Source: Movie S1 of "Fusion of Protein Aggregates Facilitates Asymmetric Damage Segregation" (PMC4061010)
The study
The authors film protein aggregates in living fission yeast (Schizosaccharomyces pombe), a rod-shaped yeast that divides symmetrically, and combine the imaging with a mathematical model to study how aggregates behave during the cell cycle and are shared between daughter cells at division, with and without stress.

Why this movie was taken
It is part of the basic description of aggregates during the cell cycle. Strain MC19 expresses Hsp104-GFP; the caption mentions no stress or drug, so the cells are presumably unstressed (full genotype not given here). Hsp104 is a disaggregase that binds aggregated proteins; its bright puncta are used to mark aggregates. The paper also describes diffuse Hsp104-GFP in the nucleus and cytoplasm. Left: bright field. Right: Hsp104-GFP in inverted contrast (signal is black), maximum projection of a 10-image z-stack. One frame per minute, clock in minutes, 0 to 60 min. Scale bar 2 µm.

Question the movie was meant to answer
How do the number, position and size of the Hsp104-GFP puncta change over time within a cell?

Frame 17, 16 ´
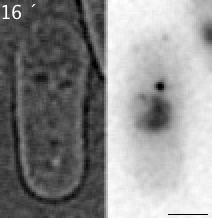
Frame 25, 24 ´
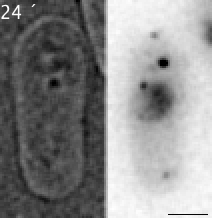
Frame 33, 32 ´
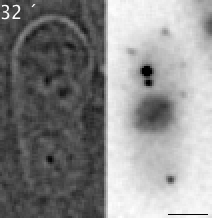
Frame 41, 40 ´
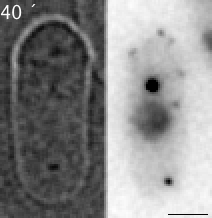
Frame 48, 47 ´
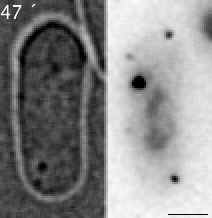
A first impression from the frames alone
Small peripheral aggregates move less than the large one, the reverse of free diffusion. Seen: the side speck in the large aggregate's half is at nearly the same place at 12-15 min and from about 30 to 51 min (mostly within 0.3 µm). The tip speck stays within about 1 µm of one spot for 50 min, and the opposite-half punctum barely moves after about 27 min. The large aggregate often moves 0.3-1 µm in one minute. Known: with free diffusion in one medium, larger particles should move more slowly. Inference: there may be two classes, a mobile perinuclear one and a small one tethered to cortex, ER-plasma membrane contacts or another fixed structure. This could set inheritance and which aggregates fuse. The notes treat all aggregates as loosely confined diffusers.

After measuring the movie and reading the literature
Rocking nucleus may jostle one large protein clump
In one of two fission yeast cells the largest protein clump moved more than the small ones near the cell edge, and until about 33 min its jumps along the cell coincided with the rocking of the neighbouring nucleus; whether the nucleus causes them is untested, nothing shows that the small clumps are tethered, and the second cell shows neither effect.

Two limits come first. No 3D tracks, membrane marker or microtubule-depolymerised movie was available, so neither tethering nor the cause of the motion could be tested. And the one other testable cell, Movie S2, goes against the finding: its small tip speck moves faster than or as fast as its very large aggregate in three matched windows, with no significant coupling to the nucleus (r 0.20, p 0.21). The count is one of two cells.

In the main movie the contrast is real for part of the time. Between 30 and 41 min the large aggregate's mean squared one-minute step is 0.135 µm², against 0.013-0.033 for the three small specks, with separate intervals. Tracking noise and drift do not explain it. But at 11-23 min the tip speck is nearly as mobile, and by 53-60 min all are alike. The excess is along the cell axis; sideways, the large aggregate is slower than the tip speck at 11-23 min, the ordinary order.

What moves it? Until 33 min its axial steps follow those of the neighbouring nucleus (r 0.77, then 0.83), at zero lag only, with three ways of measuring the nuclear edge and after dropping the largest steps. Microtubule forces on the interphase nucleus are known in this species. The simplest reading is that the rocking nucleus displaces the aggregate beside it. That is inference: a shared force would look the same, and several measurements weaken it. About half of the axial step variance stays unexplained. After 33 min the coupling is not significant, though the aggregate still moves more than the small specks. A small punctum equally near the nucleus does not follow it (r 0.09 in the same window), and the side speck moves weakly the other way (r -0.36).

Tethering is not shown. The small specks do linger, but tip specks in both cells wander before they slow, and slow as they brighten; the opposite-half punctum apparently crossed the cell first. Early identities and the faint side speck are uncertain.

The source paper finds the opposite order in its population, no anchoring, and mentions displacement by the nucleus only in anaphase. Its Fig 1A kymograph shows a similar jittery large and steadier small aggregate without comment; Figs 2 and 3 hold no motion data. One atypical cell does not overturn this. What is left is a modest, testable idea: nuclear rocking may add an active part to the motion of some aggregates.

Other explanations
1. Ordinary scatter between particles and local cytoplasm (about 22% as sole cause). For: 400-fold spread for 40-nm particles in this species; one cell; Fig 1B shows the normal order; motion persists after coupling fades. Against: does not predict coupling r about 0.8 in two successive periods.
2. Small specks tethered to cortex or ER-plasma membrane contacts (about 12%). For: they linger 20-40 min at one place. Against: tip speck mobile early and displaced at 51-54 min as the daughter nucleus arrived; opposite punctum apparently crossed the cell; Movie S2's tip speck wandered before slowing. Not excluded without 3D or a marker.
3. Growth or settling slows each speck as it brightens (compatible with the best explanation). For: tip specks slow as they brighten in 2 of 2 cells. Against: does not explain the mobile large aggregate.
4. Stage/focus jitter or tracking noise (about 2%). Against: specks do not move together, fixed synthetic spots barely move.
5. Attachment of the aggregate to nuclear envelope or a microtubule bundle: a variant of the best explanation, not separable here.

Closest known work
Nearest, opened: PMC8015250, which describes microtubule-dependent oscillation of the spindle pole body, deformation of the nuclear envelope and pushing on the interphase nucleus; same organism and force; no aggregates in the passages read. What is left as new is only the coupling of one neighbouring aggregate to that rocking, in one cell.
PMC4061010 (source, opened): same movie; population order opposite; no interphase coupling reported.
PMC10027447 (opened): 400-fold spread of 40-nm particle diffusivity, no regional difference at tips or near the nucleus; different probe and time scale.
PMC10342647 (opened): heat-induced foci in fission yeast; passages read do not treat mobility.
PMC4117435, PMC10998562 (abstracts only): budding yeast; passive diffusion insufficient in sir2 mutants; aggregates near mitochondria.

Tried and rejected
First automatic tracks of the perinuclear punctum, and of the opposite punctum before clock 24, jumped to nucleus or noise; retracked from seeds, early opposite-half data left out. Bright-field registration failed at one frame and wall positions switch edges with focus, so drift was judged from speck-to-speck correlation. A masked nuclear centroid could bias the correlation, so three far-edge measures were used. 'All specks near the nucleus are mobile' was rejected. Coupling throughout the whole movie was rejected: not significant after 33 min. Lateral coupling not found (r 0.15).

